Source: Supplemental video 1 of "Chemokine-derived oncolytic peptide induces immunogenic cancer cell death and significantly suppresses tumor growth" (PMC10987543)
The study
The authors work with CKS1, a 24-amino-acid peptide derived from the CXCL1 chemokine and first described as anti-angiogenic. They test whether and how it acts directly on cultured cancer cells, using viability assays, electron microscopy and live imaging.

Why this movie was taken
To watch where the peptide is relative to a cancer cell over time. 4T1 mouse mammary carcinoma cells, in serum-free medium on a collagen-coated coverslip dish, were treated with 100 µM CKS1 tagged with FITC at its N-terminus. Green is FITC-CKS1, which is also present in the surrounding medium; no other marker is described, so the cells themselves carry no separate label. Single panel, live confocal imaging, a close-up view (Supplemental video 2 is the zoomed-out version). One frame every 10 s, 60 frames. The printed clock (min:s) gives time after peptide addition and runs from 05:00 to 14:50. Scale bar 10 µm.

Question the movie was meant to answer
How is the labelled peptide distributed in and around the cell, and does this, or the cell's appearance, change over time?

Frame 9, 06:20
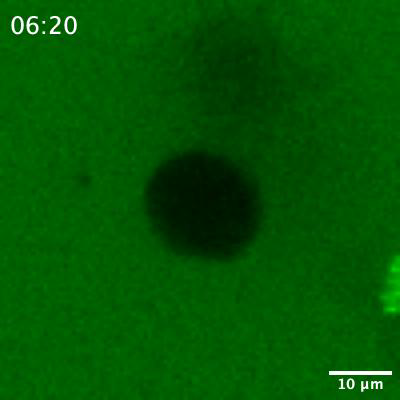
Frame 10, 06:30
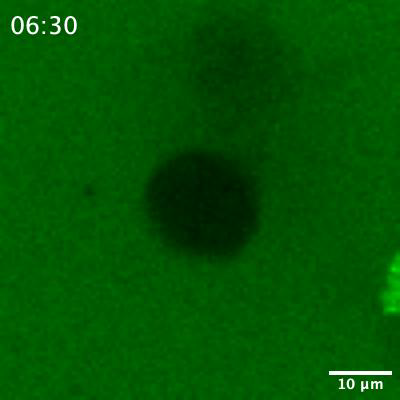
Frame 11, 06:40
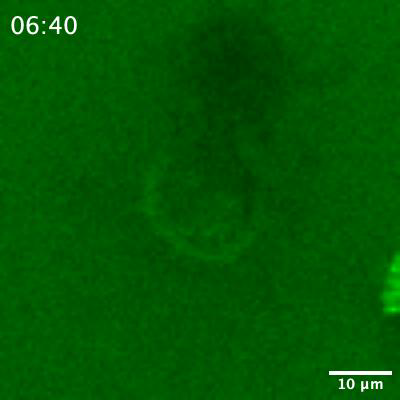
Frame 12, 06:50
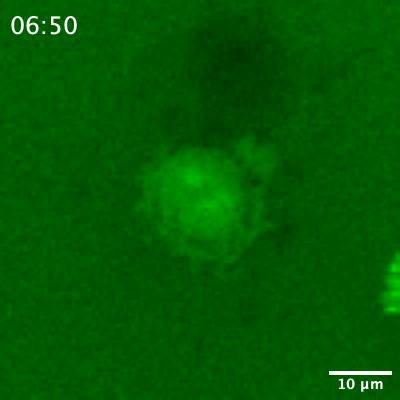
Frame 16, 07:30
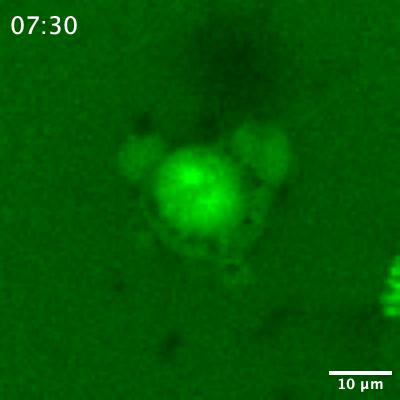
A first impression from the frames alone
Long resistance, partial leak, then flooding within about 20 s. Seen: the interior stays dark until about 06:10, is a partly filled, even grey at 06:20-06:30, nearly matches the bath at 06:40 and exceeds it at 06:50. There are no puncta and no lasting surface coat beforehand. Inference: two kinetic phases suggest small or few defects followed by a cooperative failure (rupture, pore growth or a damage threshold), rather than endocytosis or steady translocation. A membrane repair system that holds for minutes and is then overwhelmed could also give a delay followed by collapse.

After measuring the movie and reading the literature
Cancer cells leak slowly, then suddenly flood
A tumour cell bathed in a glowing membrane-attacking peptide stays dark for minutes, turns evenly grey for about 20 seconds, then fills abruptly; in six of seven filling cells in the same dish, slow-then-fast entry fits better than a single step, but why the entry speeds up is untested.

Three limits come first. There is no inert-dye, untreated or inactive-peptide control, no repair, calcium or osmotic test, and only 10 s sampling. The sequence below is seen; its cause is inferred.

The pattern is real. The 4T1 cell excludes FITC-CKS1 until about 06:10, is evenly grey at 06:20-06:30, matches the bath at 06:40 and far exceeds it at 06:50: core intensity 8.6, 11.5, 22.7, 32.2, 82.5, 144.7 over frames 7-12 against a bath of about 88-98. In the grey phase nucleus and cytoplasm are similar; nuclear excess appears only after both reach bath level. There are no puncta. Other cells show no step at those frames, so this is not focus.

It repeats within the field. Of nine dark cells tracked, seven fill at their own times and two never do. Two successive rates beat delayed exponential, logistic and power-law entry in six of seven; one prefers a single step. But only two of seven show a nearly flat early rate before the jump, and four accelerate gradually, so two distinct states are not established. In CT26 cells, roughly 7 of 25 traces show a shoulder by eye; in the two with usable masks and a clear plateau the cytoplasm itself pauses and then fills, so nuclear binding is not the whole second step. One calcein-loaded cell treated with unlabelled peptide swells for about nine minutes, then loses its cytoplasm abruptly.

My explanation, at about even odds, is a leaky membrane that later fails; continuous self-accelerating leak is the main rival. Endocytosis does not fit. 'Small or few' defects are not shown. In five of six cells profiled the bath clearly dims around leak onset, and around the main cell it hardly deepens at the flood. That suggests outflow or a hidden peptide sink already in the 'partial' phase, although an out-of-focus neighbour may contribute there, and in cells 8 and 9 the halo deepens into the flood. Repair is untested; a surface threshold predicts the same lag.

The paper already describes influx, swelling and bursting from calcein, and draws pores followed by lysis. In the passages read it does not mention two-rate entry, and Fig. 3B skips the grey frames. Its ring-before-entry claim is illustrated by the 06:40 frame, when the interior is already at bath level.

Damage preceding bulk peptide entry is known, closest in single E. coli with oligoarginine, with lag or abrupt entry in yeast. This is a new case of a known kind. Deciding tests: sub-second imaging with sized dextrans, osmotic protectants, glycine or NINJ1 loss, and an inactive FITC peptide.

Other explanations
1. One continuous, self-accelerating permeabilisation, about 33%. For: graded rise in 4 of 7 cells (1, 5, 8, 9) and the single-step cell 2. Against: the two-rate model beats the logistic and power-law curves in 6 of 7 cells; flat early rate in cells 3 and 7. 10 s sampling cannot settle it.
2. One breach from the start, with an apparent second step from dye effects (pH-sensitive or self-quenched FITC, slow exclusion, then binding), about 12%. For: bath dimming starts with the leak and hardly deepens at the flood in the main cell. Against: cytoplasm and nucleus reach bath level together before nuclear overshoot; outline breaks up and blebs appear at frames 11-13.
3. Repair holds, then is overwhelmed, about 3% as the cause. For: the paper mentions repair as possible. Against: no reporter and no recovery seen in the filling 4T1 traces before the flood. A lag is equally expected from a surface threshold.
4. Focus, drift, display: under 2%. 
5. Endocytosis: under 1% for this entry; no puncta, bath level reached within tens of seconds.
6. Light damage from imaging a bright FITC bath: not excluded as an accelerator. Unlabelled CKS1 also gives lag and burst, but under calcein illumination and in a movie without an untreated control.

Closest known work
Nearest, PMC11292251 (selected passages opened): labelled R9 on single E. coli. Calcein leaks gradually from 125 s; peptide signal plateaus at about 50 s and rises again at 175 s. Same: membrane damage precedes major peptide entry in a single cell. Different: bacterium, first plateau is peptide associated with the cell, no burst reported in those passages. What is left as new: the even interior partial fill followed by a faster fill in mammalian tumour cells, and the bath dimming.
PMC2568956 (passages opened): FITC-histatin-5 enters Candida from one surface site and spreads fast after surface binding. Different: yeast, visible entry site and coat.
PMC5333355 (passages opened): FITC-PuroA in Candida reaches the nucleus within a minute, pores after 35-45 min. Same: lag before membrane failure, nuclear binding. Different order and time scale.
PMC10657445 (passages opened): swelling induces NINJ1 oligomerisation; PEG delays permeabilisation. A possible leak-to-rupture route, untested here.
Listings only, not opened: PMC4741498 (LTX-315), PMC9754625 (glycine/NINJ1), PMC6338858 (LL-37 flooding E. coli).

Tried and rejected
Focus shift: rejected, other cells do not step. Display rescaling: rejected, the step is field-wide and earlier. Delayed single-exponential entry: rejected for 6 of 7 cells, kept for cell 2. Nuclear binding as sole cause of the second step: rejected in CT26 cells 662 and 804; not testable in 881 (cytoplasm mask 40 px) and weak in 455 (144 px). Bath dimming as visible uptake: a rough estimate (half-space, my arithmetic) gives a deficit of about three cell volumes of bath when the cell has visibly gained about 0.1, so it does not fit, but geometry and linearity are assumed and an out-of-focus neighbour may contribute. The halo is not uniform: it partly recovers in cell 3, and still deepens into the flood in cells 8 and 9; cell 2 was not profiled. Calcein decline in movie 4 includes early saturation and probably bleaching, so only swelling and abrupt loss are used. Movie 5 was not measured. Searches found no live two-rate entry curve in mammalian cells among titles and abstracts.

